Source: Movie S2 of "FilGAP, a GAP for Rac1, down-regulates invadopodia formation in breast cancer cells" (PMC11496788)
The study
The authors use cultured breast cancer cells on gelatin to test what FilGAP, a protein that inactivates the small GTPase Rac1, does in invadopodia, the actin-rich protrusions with which tumour cells degrade extracellular matrix.

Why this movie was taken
It is one of a set comparing control cells with cells treated with siRNA against FilGAP. This one shows an MTLn3 rat mammary adenocarcinoma cell treated with FilGAP siRNA KD#1. The single greyscale channel is mCherry-cortactin; cortactin is a core component of invadopodia, and the authors use spots of it to score invadopodia. Cells were seeded on gelatin for 1 hour, serum-starved for 3 hours, then given EGF (50 ng/ml) and imaged immediately at 37°C with a 100× objective. One panel, 31 frames, 2 min apart, for 1 hour; the printed clock runs from 00:00 to 01:00 (read as hours:minutes). Scale bar 10 µm.

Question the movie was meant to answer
Does the distribution of cortactin, including any spots, change after EGF in a cell treated with FilGAP siRNA, and if so when and where?

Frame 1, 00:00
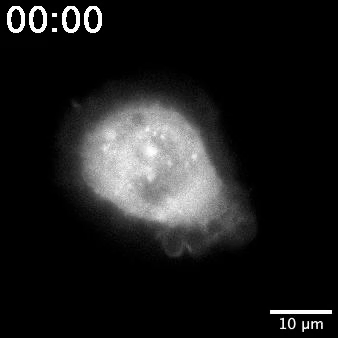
This tumour cell can build invadopodia, actin-rich protrusions pushed from its underside into the gelatin. In carcinoma cells, other work shows that within seconds of a stimulus such as EGF, cortactin, cofilin, N-WASP and Arp2/3 form a precursor core, which Tks5 then holds at the membrane and Arg phosphorylation of cortactin helps to mature (PMC5099927). Rac1 drives lamellipodia at the cell edge and acts both ways on invadopodia: in breast cancer cells its activation can promote them (PMC9337990, PMC10920093), whereas Trio-Rac1-Pak1 signalling can disassemble them, probably through cortactin phosphorylation (PMC5388532). FilGAP switches Rac1 off and restrains lamellipodia (PMC10904226), so its depletion might favour edge protrusion and give either more invadopodia or shorter-lived ones; the movie tests how cortactin responds.

At the start of imaging, the serum-starved cell is compact, and most mCherry-cortactin is diffuse in its cytoplasm. A dimmer area, off-centre and nearer one margin, may be the nucleus. Cortactin is not concentrated along the edge, so no strong lamellipodium is engaged yet. Several small puncta and a larger central cluster already exist, so spots here are not all products of EGF. They could be invadopodium precursors or cortactin on endosomes; without a matrix-degradation signal, one frame cannot decide. At one end, rounded, dim protrusions with thin cortactin rims look like blebs, suggesting local cortical contraction, while a faint skirt around the body may be thin lamella or out-of-focus light.

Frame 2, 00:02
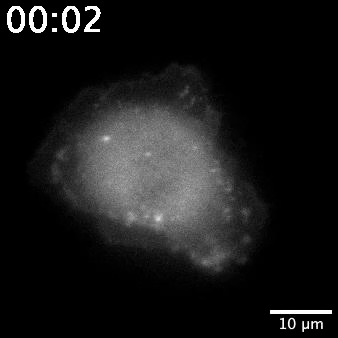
Within two minutes of EGF, the cell appears to be spreading: a thin, irregular-edged lamella now surrounds much of the body, reaches about 3–4 µm past the former faint skirt on one flank, and enlarges the cell's visible footprint by roughly a quarter. In MTLn3 cells, EGF is known to trigger Arp2/3-driven lamellipodia within minutes, with Rac1 contributing, so timing and place fit. Some gain may be apparent, because the dimmer, softer cell body suggests the focus has moved toward the substrate. The earlier skirt was therefore probably thin lamella, at least in part.

Cortactin now marks many small puncta in the lamella and along the body's margin, with a patch where the blebs were, suggesting that branched actin is replacing or reinforcing the blebbing cortex there. At the position of the central cluster only one small, faint spot remains, while brighter spots lie beneath the body near two of its margins. The focus change means these cannot yet be called newly assembled invadopodium precursors, nor the cluster dispersed; persistence in later frames will help decide.

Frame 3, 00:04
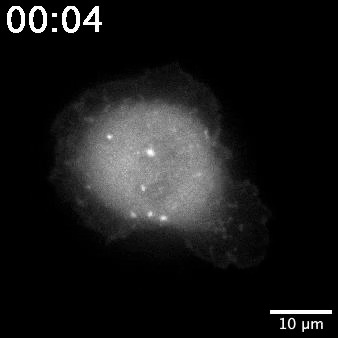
Cortactin is now concentrating at discrete sites beneath the cell body, as expected if EGF signalling is recruiting it to invadopodium precursors. A faint spot under the centre has become the brightest in the cell, another has appeared between it and the body's margin, and a row of three at that margin stands out more clearly. Sharper focus probably contributes, but the central spot gained far more than the bright spot near the opposite margin, which argues for local recruitment. Precursor cores are known to assemble within seconds of growth factor (PMC5099927); endosomal cortactin remains possible, although several spots nearly hold their positions, which favours anchored structures.

The lamella is remodelling rather than simply expanding: one pointed corner has drawn back by about 3 µm, while the formerly blebbing end has become a thin, flat lobe. Its cortactin patch has dispersed into faint puncta, so the actin behind it was probably transient. The control cell of this set also carries many cortactin puncta under its body and lamella in these first minutes, so an early burst of spots is not by itself a sign of FilGAP loss.

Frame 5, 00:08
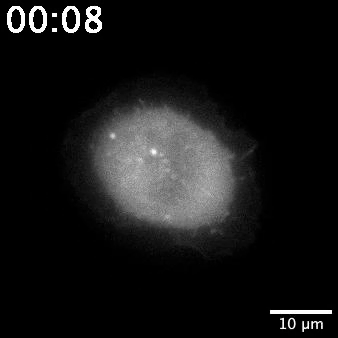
The cell body is sliding over its brightest cortactin sites, which suggests that these are anchored below it. Between 00:04 and 00:08 the thick body moves about 2 µm toward the formerly blebbing end, advancing on that side and withdrawing by a similar amount on the other, with little change in width. The brightest central spot and the one near the trailing margin move only about 0.5 µm and keep their spacing, so the trailing margin closes on the latter. Attachment to the gelatin, as in invadopodium precursors, explains this better than endosomes carried with the cytoplasm.

Other sites fade in sequence: one of the three marginal spots is almost gone by 00:06, and by 00:08 only a faint one remains and the spot nearer the nucleus has vanished. Precursors are known to turn over within minutes, but the sharper outline of the body and blurred lamella suggest a higher plane, which may hide some. A new chain of faint puncta beside the nucleus could be endosomal cortactin.

The lamella has also drawn back by roughly 3 µm on the trailing side and lost most of its puncta, so the first spreading response is subsiding. A thin line and fine projections on the flank next to the formerly blebbing end may be ruffles or microspikes, consistent with continuing actin remodelling.

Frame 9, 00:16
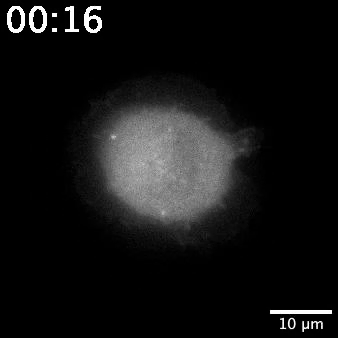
The cell has lost its brightest cortactin site, probably by disassembly. The central spot brightens between 00:08 and 00:10 and is still bright at 00:12, then is lost by 00:14, leaving at most a faint patch, and is absent at 00:16. The body's outline is equally sharp at 00:12 and 00:14 and the spot near the margin stays bright, so defocus explains this loss poorly, though an endosome moving away remains possible. A spot visible for about ten minutes at nearly one place, and then lost in under two, would suit a precursor that turned over before stabilising.

Not all sites share that fate. The one near the body's margin persists but ends smaller. At the opposite margin a spot is hardly detectable at 00:12, bright at 00:14 and weaker by 00:16, within about 1 µm of the faint one left from the earlier row of three. Cortactin may therefore have been recruited again to one site, or the site may have come back into focus.

Meanwhile the thick body becomes smaller in outline and rounder, drawing in about 2 µm at the formerly blebbing end. On the flank beside that end, cortactin marks a streak at 00:12 and a small ruffle-like protrusion at 00:16, suggesting that branched actin there assembles in bursts.

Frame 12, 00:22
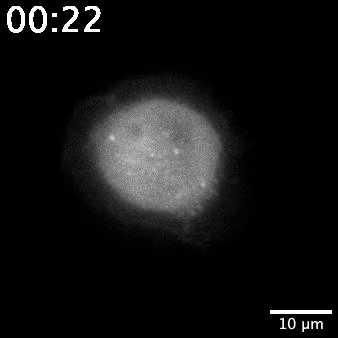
The cell is turning over most of its cortactin sites while keeping one. The site on the side away from the formerly blebbing end has been recognisable at nearly the same place since 00:02; it brightens by 00:20 and persists to 00:22, holding its place as the body's margin shifts outward past it. Margins have now moved both ways across this site without carrying it along, which favours a structure anchored to the gelatin, such as a longer-lived invadopodium precursor, though maturation would need degradation evidence. The other marginal site fades by 00:18 and is gone by 00:20. Further sites are briefer: one between nucleus and margin is bright only at 00:20, and by 00:22 others stand out beside the nucleus and near the margin. Some may be endosomes moving, as two-minute sampling cannot link them, or spots crossing focus.

The cell may also be shifting its protrusive activity. The ruffle on the flank beside the formerly blebbing end shrinks by 00:20 and is gone by 00:22, and the body there draws in about 2 µm, while thin lamella extends from the opposite flank without a strong cortactin rim.

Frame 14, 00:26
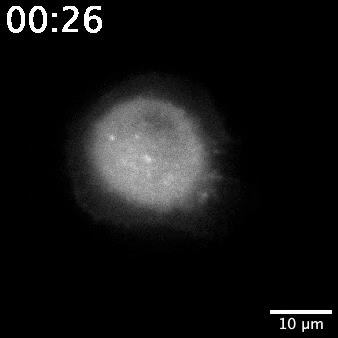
The cell is pulling its thick body in from the formerly blebbing end while one cortactin site stays put. By 00:26 the body's margin there has retreated about 2 µm, and the dim nuclear region lies about 3–4 µm further from it, close to another margin, so the contents move at least as far as the cortex, probably through actomyosin contraction. The opposite margin advances by less than 1 µm, so the body narrows as well as shifts. Faint cortactin streaks and a punctum lie outside the withdrawn margin; they may be small ruffles or material left along retraction fibres.

The persistent site hardly moves and is still bright, though weaker at 00:26, which strengthens the case for anchorage to the gelatin. Nearer the centre, a small spot may have grown into the larger, elongated one seen from 00:24. It lies within about 1.5 µm of the central site lost by 00:14, so cortactin may be returning to that region, but its shifting position leaves endosomal cortactin plausible. The brighter spot beside the nucleus is missing from 00:24, and by 00:26 a faint one appears between the persistent site and the nucleus. The softer image at 00:24 means focus may contribute to these brief changes. Turnover still outpaces any net build-up of sites.

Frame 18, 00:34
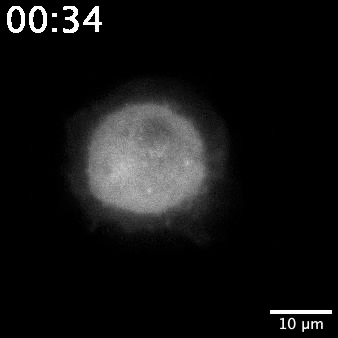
The cell has now lost its most durable cortactin site, after holding it for about 26 minutes. Visible from 00:02, it softens at 00:28 without moving and is missing by 00:30. The blurred body and clearer lamella suggest focus at 00:30 lies near the gelatin, where an anchored invadopodium should show, so disassembly is likely. Its loss does not argue against a stabilised structure: invadopodia in mouse fibroblasts, marked by Tks5, lasted about 17 minutes on average (PMC5388532). A fixed site of this duration therefore remains the best invadopodium candidate here, though it is unproven without a degradation signal.

The elongated central spot disappears by 00:28. New sites are brief: one near the nucleus and margin is bright only at 00:28, another several micrometres from the lost site only at 00:30, and by 00:34 just two small spots stand out. These could be short-lived precursors or moving endosomes, and the sharper nucleus at 00:34 suggests a higher plane that may hide ventral sites.

Withdrawal from the formerly blebbing end has paused, while the body fills out by about 2 µm on another flank. The whole footprint, lamella included, is now about a third smaller than at 00:02, even when the lamella is clear, so the early spreading was transient. Thin projections remain in the lamella, without a strong cortactin rim.

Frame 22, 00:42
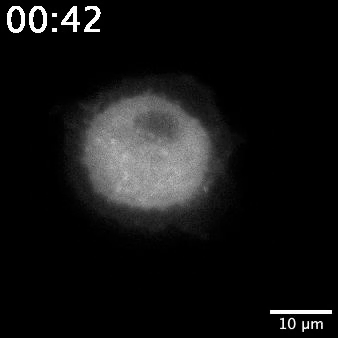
The cell still makes cortactin sites but does not keep them. Both small spots from 00:34 are gone at 00:36. At 00:38 a single compact, bright spot stands beneath the body, about 2 µm from one of those positions, and by 00:40 it too is missing. If it is a precursor, it assembled and disassembled within about four minutes; an endosome passing through focus would look similar. By 00:40–00:42 cortactin instead forms fainter clusters scattered through the cytoplasm. The dim nucleus now looks larger and clearer, suggesting a higher plane, so these clusters are more likely endosomal and ventral sites could be hidden.

Protrusion continues in local bursts: a pointed lamellar projection reaches out on one flank at 00:36–00:38 and shrinks by 00:40, while small ruffles arise elsewhere. The thick body widens by roughly 2 µm and its margin beside the nucleus moves outward by 1–2 µm, so the cell is reshaping, though the focus change may contribute.

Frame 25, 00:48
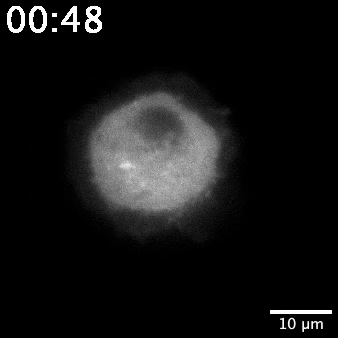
The cell gathers cortactin into one bright site again, after several minutes with only faint clusters. At 00:44 small puncta lie beside the nucleus, near the margin and in the opposite cytoplasm; by 00:46 most have blurred or gone, leaving a diffuse patch. By 00:48 an elongated site, roughly 2 µm long, stands out within 1–3 µm of those earlier clusters. Cortactin may have been recruited there within two minutes, as in a new precursor, or endosomes may have clustered. The nucleus and body margin are sharp at 00:48, suggesting a plane above the gelatin, so I lean slightly toward endosomes; persistence would help decide.

The body's margin beside the nucleus becomes more angular, while one flank draws in and the opposite one advances, each by about 1 µm, with the nucleus shifting slightly the same way. This probably reflects uneven cortical tension. A thin lamellar projection is lost from the retreating flank and another appears on the advancing one, so protrusion remains local and transient.

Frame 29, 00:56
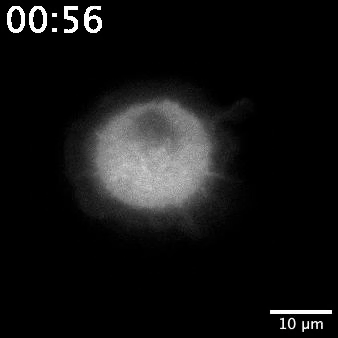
The cell still fails to hold a cortactin site, and it ends the interval slightly more compact. The elongated site has faded into a faint patch by 00:50. At 00:52 two compact spots appear, one little more than 1 µm from that position and the other just inside the opposite margin. The clearer lamella then suggests focus near the gelatin, so these are reasonable precursor candidates. The first could be the remains of the elongated site, which has shifted further than the body has and so looks more like a mobile endosome than a fixed precursor. Both spots are missing by 00:54, but the nucleus sharpens again, so a higher plane may be hiding them. Only weak puncta remain at 00:56.

Between 00:54 and 00:56 the body narrows by about 1 µm and becomes rounder, without brightening further. Mild cortical contraction could do this, but the nuclear profile shrinks too, so a different slice through a domed cell could explain much of it. Meanwhile, one small flank protrusion lengthens into a narrow projection reaching several micrometres from the body, and a thin spike lies further along. Local protrusion therefore continues while the body rounds.

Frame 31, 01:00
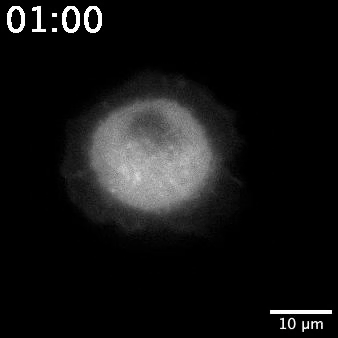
The cell ends the hour still making cortactin sites that do not last. A compact spot appears at 00:58 just inside the body's margin, near small flank protrusions, and is gone by 01:00. By then a brighter cluster with smaller puncta lies in the cytoplasm away from the nucleus, where cortactin was only weakly clustered before. The clearer lamella suggests focus closer to the gelatin, so these could be new precursors, but perinuclear endosomes remain possible and no later frame tests their persistence.

The narrow projection is lost by 00:58, so its actin support was short-lived. At 01:00 thin lamella surrounds the body, without a strong cortactin rim. The body is about 1 µm wider again, so the slight rounding before it was probably partly a focus effect.

Overall, EGF is followed by early spreading, a few sites of which one held its place for about 26 minutes, and then mostly brief clustering without lasting build-up. Rac1 could contribute by promoting the early sites, by speeding their turnover, or both, but Rac1 activity is not shown here and this cell alone cannot separate these.

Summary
Invadopodium precursors form when Arp2/3, N-WASP and cortactin build an actin core; known work places EGF receptor signalling upstream, with Rac1 affecting both lamellipodia and invadopodium dynamics. This MTLn3 cell begins compact and blebbing, with cortactin puncta already present (00:00). By 00:02 a thin, punctate lamella enlarges its footprint by roughly a quarter; the blebbing end then flattens, and by 00:04 a central cortactin spot has become the brightest. That spot lasts to 00:12 and is lost by 00:14. A site near the body's margin keeps nearly the same place from 00:02 to 00:28, while the body moves over it in both directions, which suggests anchorage; it is missing by 00:30. A site at the opposite margin is seen, with a gap, from 00:02 to 00:18. Meanwhile the spreading subsides: by about 00:30 the footprint is a third smaller than at 00:02, and the thick body has withdrawn from the formerly blebbing end (mainly 00:22–00:26). Afterwards cortactin gathers briefly, in spots at 00:38, 00:48, 00:52 and 00:58 and in scattered clusters at 00:42 and 01:00. Lamellar projections come and go, and cortactin never forms a strong continuous rim. Repeated focus drift limits claims about assembly and disassembly.

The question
Partly answered. Cortactin's distribution changes after EGF: distinct spots are most numerous from 00:02 to 00:06, beneath the body and near its margins; one persists for about 26 minutes; and after 00:30 spots are few and brief, with no lasting increase by 01:00. However, puncta precede any visible response (00:00), no pre-EGF sequence exists, and neither gelatin degradation nor a second core marker separates invadopodia from endosomes. My earlier emphasis on Rac1-driven turnover was one-sided, because Rac1 activation can also promote invadopodia (PMC9337990, PMC10920093). Among the set's companion movies, the control cell also has many puncta in the first minutes and later holds a small spot near its nucleus for about 26 minutes, whereas a cell treated with a second FilGAP siRNA (KD#3) keeps bright spots in two places for most of the hour. This cell's longest-lived site is thus no longer-lived than the control's. With one cell per condition, and this one rounder and less spread, neither the frequency nor the lifetime of its spots can be attributed to FilGAP depletion.

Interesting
1. The blebbing end became a thin lobe within four minutes (00:00–00:04). EGF may have shifted that cortex from contraction-driven blebs to Arp2/3-driven protrusion. I am moderately sure of the change but not its cause. Image membrane and myosin II before and after EGF or vehicle, with and without Arp2/3 inhibition.

2. The presumed nucleus is a weak, elongated dim zone somewhat off-centre at 00:08; by 00:14 the dim zone lies about 5 µm from the body's centre, and from 00:26 it sits close to a different margin, while late puncta gather mainly in the cytoplasm away from it. The cell may be repositioning its nucleus and endosomal compartment. Confidence is low, given focus drift and the indistinct early outline. Label DNA, centrosome and early endosomes in z-stacks.

3. Spots differ in persistence: the marginal site lasted about 26 minutes without following the body, the central one about ten, and others appeared in one frame. They may mix anchored invadopodia with mobile endosomes. Confidence is moderate. Use faster TIRF imaging with Tks5, an endosome marker and fluorescent gelatin, comparing control, knockdown and rescued cells.

